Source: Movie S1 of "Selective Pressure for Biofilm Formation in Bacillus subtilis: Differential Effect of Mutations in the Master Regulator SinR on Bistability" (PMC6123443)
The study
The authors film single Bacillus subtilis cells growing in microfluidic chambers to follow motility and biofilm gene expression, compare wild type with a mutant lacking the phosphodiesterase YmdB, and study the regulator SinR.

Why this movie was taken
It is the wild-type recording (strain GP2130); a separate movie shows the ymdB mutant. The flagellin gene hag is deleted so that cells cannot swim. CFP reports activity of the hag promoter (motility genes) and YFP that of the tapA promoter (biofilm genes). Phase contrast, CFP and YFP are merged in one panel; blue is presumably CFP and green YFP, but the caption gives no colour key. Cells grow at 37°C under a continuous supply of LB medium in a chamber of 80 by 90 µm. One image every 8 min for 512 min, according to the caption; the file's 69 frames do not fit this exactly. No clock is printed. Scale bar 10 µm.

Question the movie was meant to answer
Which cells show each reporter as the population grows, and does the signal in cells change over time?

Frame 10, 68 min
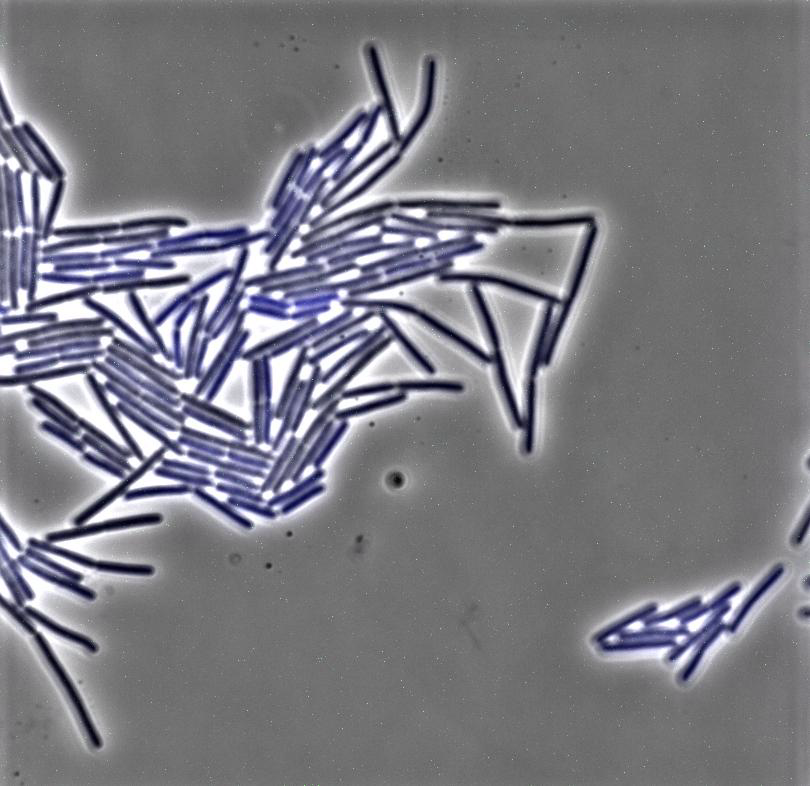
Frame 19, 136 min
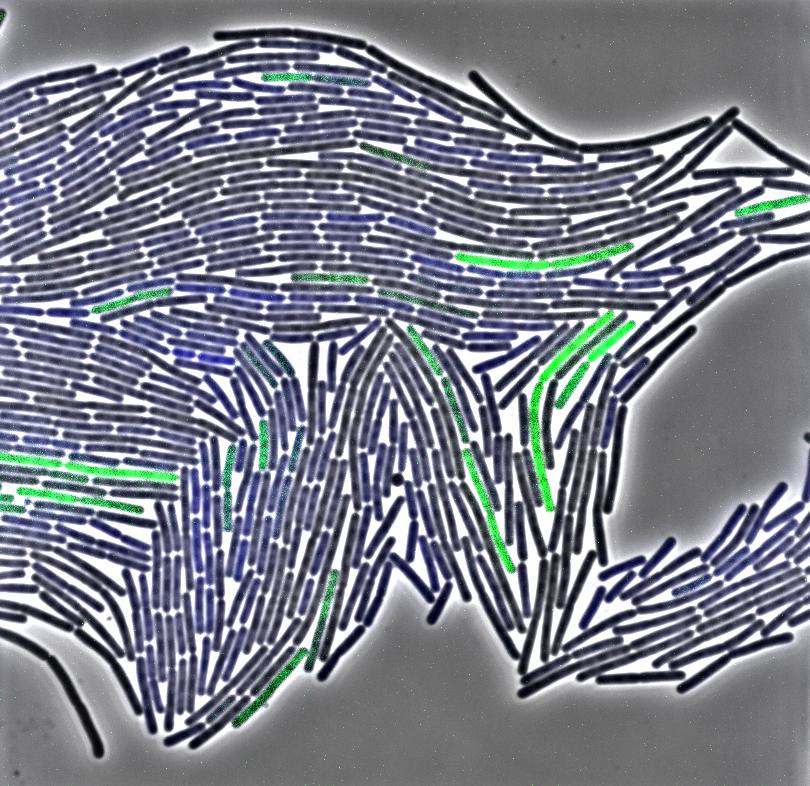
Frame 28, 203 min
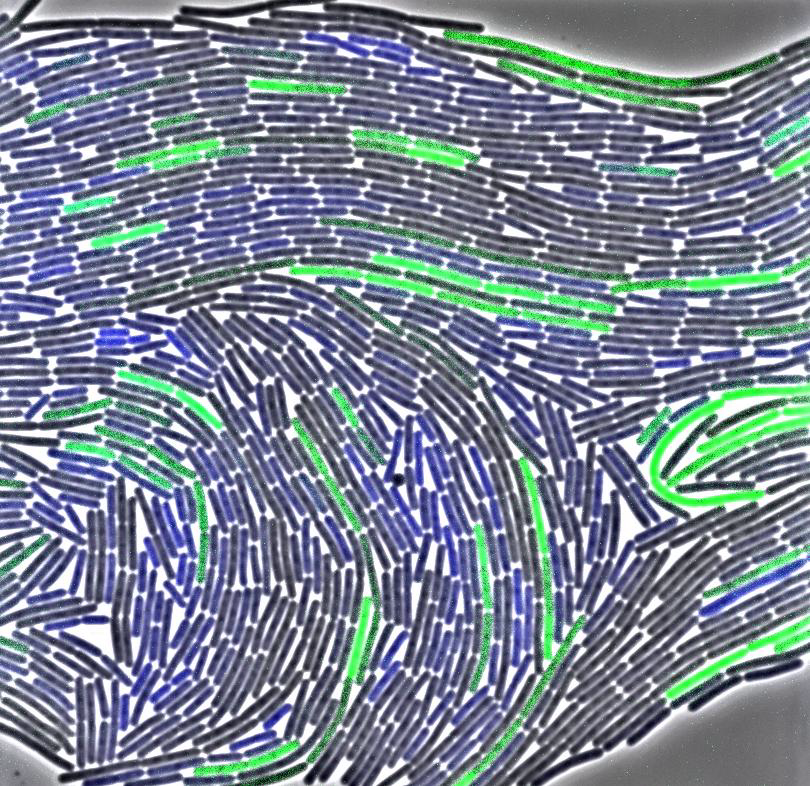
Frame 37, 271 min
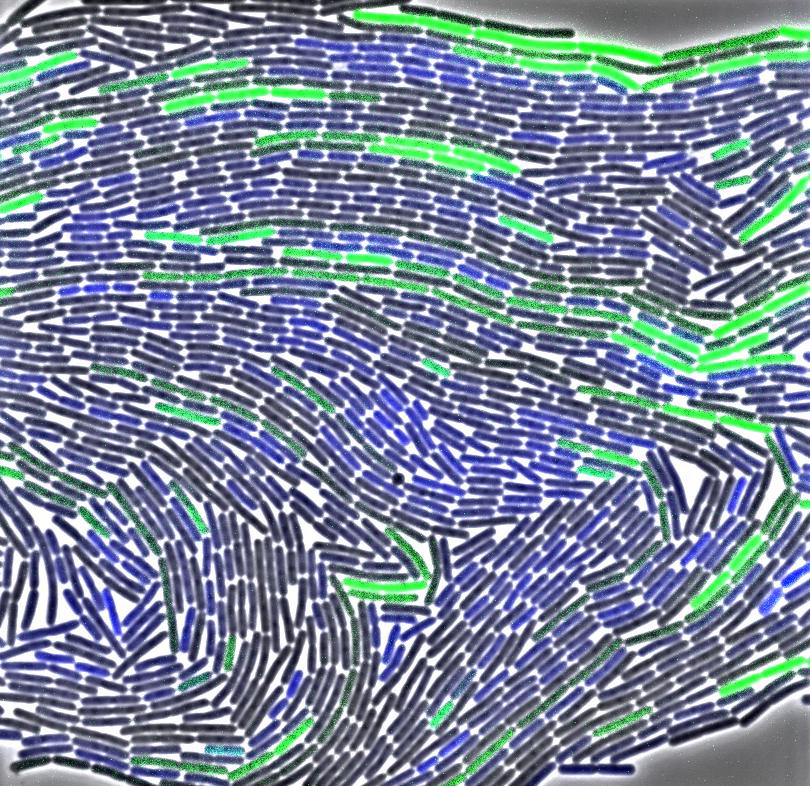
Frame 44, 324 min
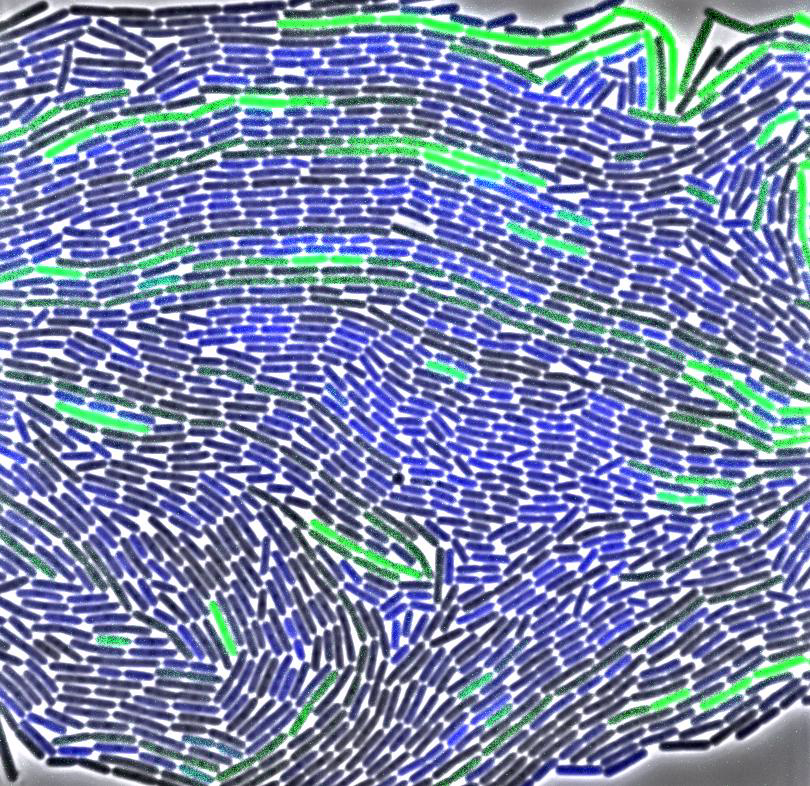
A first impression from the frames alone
A single line becomes exceptionally hag-bright inside a nearly hag-dark family. Seen: among rods almost dark for hag, one rod beside a faint tapA chain is clearly bright by 203 min, brighter still at 218, and persists as one or two bright rods to 271 min while touching neighbours stay dark. It stands out before the colony-wide hag rise and while the neighbours share its medium. Inference: rapid growth should dilute CFP, so this needs strong new synthesis, an abrupt motility switch-on in one cell. Most hag changes in the notes are graded and family-wide, so this suggests hag can also fire abruptly in single cells. Its kinship to the adjacent tapA chain is unresolved; if they are sisters, they have diverged to opposite programmes.

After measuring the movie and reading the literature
One swollen, stalled cell turns on motility gene
In a growing bacterial colony one long cell (1 of 1 followed) turned its motility-gene reporter on over about an hour while the cells touching it stayed dark, but it was already growing slowly and then swelled and stopped growing, so it is an odd cell rather than clean evidence of a sudden switch.

First, what limits this: one rod, no raw channels, and a population test that gives the suggested cause little support.

In Bacillus subtilis, dark cells can turn on the motility programme, reported here by hag-driven CFP. The first reader saw one rod do this inside a nearly dark family and proposed an abrupt single-cell switch. The rod is real. Its blue signal climbs from 25 to 141 units between frames 22 and 30 (158-218 min) while nearby cells stay near 14-24. It is followed in place from dim to bright.

'Abrupt' is too strong. The rise takes about eight frames, like the paper's own off-to-hag example, Fig 2A, over about 80 min. That is a different cell of the same field, and none of the six tracks in Movie S3 is this rod.

The first reader missed that the cell is abnormal. In frames 22-25 it is an undivided filament of 10-12 µm lengthening about 6% per frame, while 3 of 3 measured neighbours gain 15-17% (one frame pair, hand-placed ends). After division its daughters are about 30% wider than the median cell and one is paler in phase. The left daughter stops elongating while colony cells lengthen 5-10% per frame. The premise that rapid growth dilutes its CFP fails.

Lost dilution alone still cannot explain the brightening. Over three unclipped frames the corrected signal rises about fourfold, whereas arrest with unchanged synthesis would add at most about 45%. New synthesis is inferred, assuming a roughly linear display. Autofluorescence of a dying cell remains possible: its green signal is on the high side. Against it, brightening starts before swelling, and wide objects are usually not blue.

Did slowing trigger the switch? Untested in this cell. Across 1206 tracked pairs, slow growth goes only weakly with blue level (-0.22) and barely with blue gain (-0.10). Of the 61 fastest risers 35 grow below the median, close to chance, though 12 are clearly slow, 20% against 7% overall. A normal-width line also lights up alone.

The adjacent tapA chain slides alongside by frame 25, and its end-to-end partner is another, dark rod. Sisters diverging is unsupported; wider kinship is unresolved.

Locally bright cells also occur in the ymdB mutant. The paper reports the switch in general, and reduced growth concentrating sigma-D is already a listed mechanism; the primary paper was unavailable. Verdict: one more off-to-on hag switch, in one slow, swelling, finally arrested cell.

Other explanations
1. Passive CFP accumulation as growth slowed. For: growth 0.4 times neighbours', then zero. Against: predicted gain at most about 45%, observed over 200%. As sole cause: 7%.
2. Autofluorescence or altered optics of a swollen, dying cell. For: wide, pale, arrested; G-R of 13-19 in the left daughter and up to 32 in the right lies high for equally blue cells (median 7, p95 18 at B-R 140-170), though chroma bleed or weak tapA would do the same. Against: the rise starts while the rod still grows and looks normal in phase; wide objects are not generally blue (201, including segmentation errors and repeat views, mean blue rank 0.31). 13%.
3. Hag-bright cell carried in from another family. Against: the same rod is followed from dim at frame 22 to bright at frame 30. Under 3%.
4. Display rescaling, duplicate frames or bleaching. Against: neighbours do not change; no near-duplicates. Under 2%.
5. Healthy, instantaneous switch as first proposed. Against: the rise takes about 8 frames, and the cell is abnormal. 10%.
6. Sister of the tapA chain diverging to the opposite programme. The chain's tip lies beside this rod's tip at frames 22-24, then slides about 35 px along it by frame 25; its collinear end-partner is another, dark rod. Unsupported; wider kinship unresolved.
Rivals overlap, so figures are not meant to sum to 100%.

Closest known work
- PMC6123443 (opened, source; nearest): same strain, field and reporter; a single dark cell turning hag on over about 80 min. Different: another cell, and no growth or shape. Left as new: only that one such cell was slow, filamentous, then swollen and arrested.
- PMC8849057 (opened in part): states that hag is bistable under sigma-D, with mechanisms including 'a differential reduction in growth rate causing a concentration effect of sigma-D'. Same: reduced growth linked to sigma-D ON. Different: cited mechanism; no swollen or arrested cell in the passages read.
- PMC13729185 (opened in part): cites Syvertsson et al. 2021 for slower growth and smaller cell size influencing bimodal motility; its own arrested cells are small, not swollen.
- PMC6282208 (opened in part, commentary on the source): interconversion of cell types; nothing on growth in the passages read.
- PMC8316123 (Syvertsson et al. 2021): tried, not available; probably the nearest on mechanism, known only through the papers above.
- PMC13277317, PMC7031267, PMC5296600: abstract openings only, not opened.
Norman et al. 2013 (microfluidic motile/chained switching) is recalled, was not found by search and is not used as a test.

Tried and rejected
- Duplicate frames: none. Saturation limits only the later plateau.
- 'Wide cells are bright in general': rejected; mean blue rank of wide objects 0.31 in S1 (201) and 0.22 in S2 (9); width against blue gain -0.08.
- 'Slow growth predicts hag gain': at most weak, -0.10; 35 of 61 fastest risers slower than the frame median. Against my causal reading.
- The two strongest local outliers have normal width (5.7 and 5.2 px). The one viewed, near x 440, y 752 at frame 40, was already blue by frame 34, so swelling is not required. Its two growth readings late, at frames 43-44, were -0.009 and -0.066 against the frame median, too few to use.
- Automatic segmentation of the rod before division failed because filaments fuse with neighbours; hand-placed axes used.
- Overlap tracking returned almost only the two daughters near the rod; patch matching gave 1-3 cells at frames 22-26 and almost none in the lower right.
- S2 growth test: 6 pairs, not usable.
- Sisterhood with the tapA chain, traced to frame 14: unresolved.

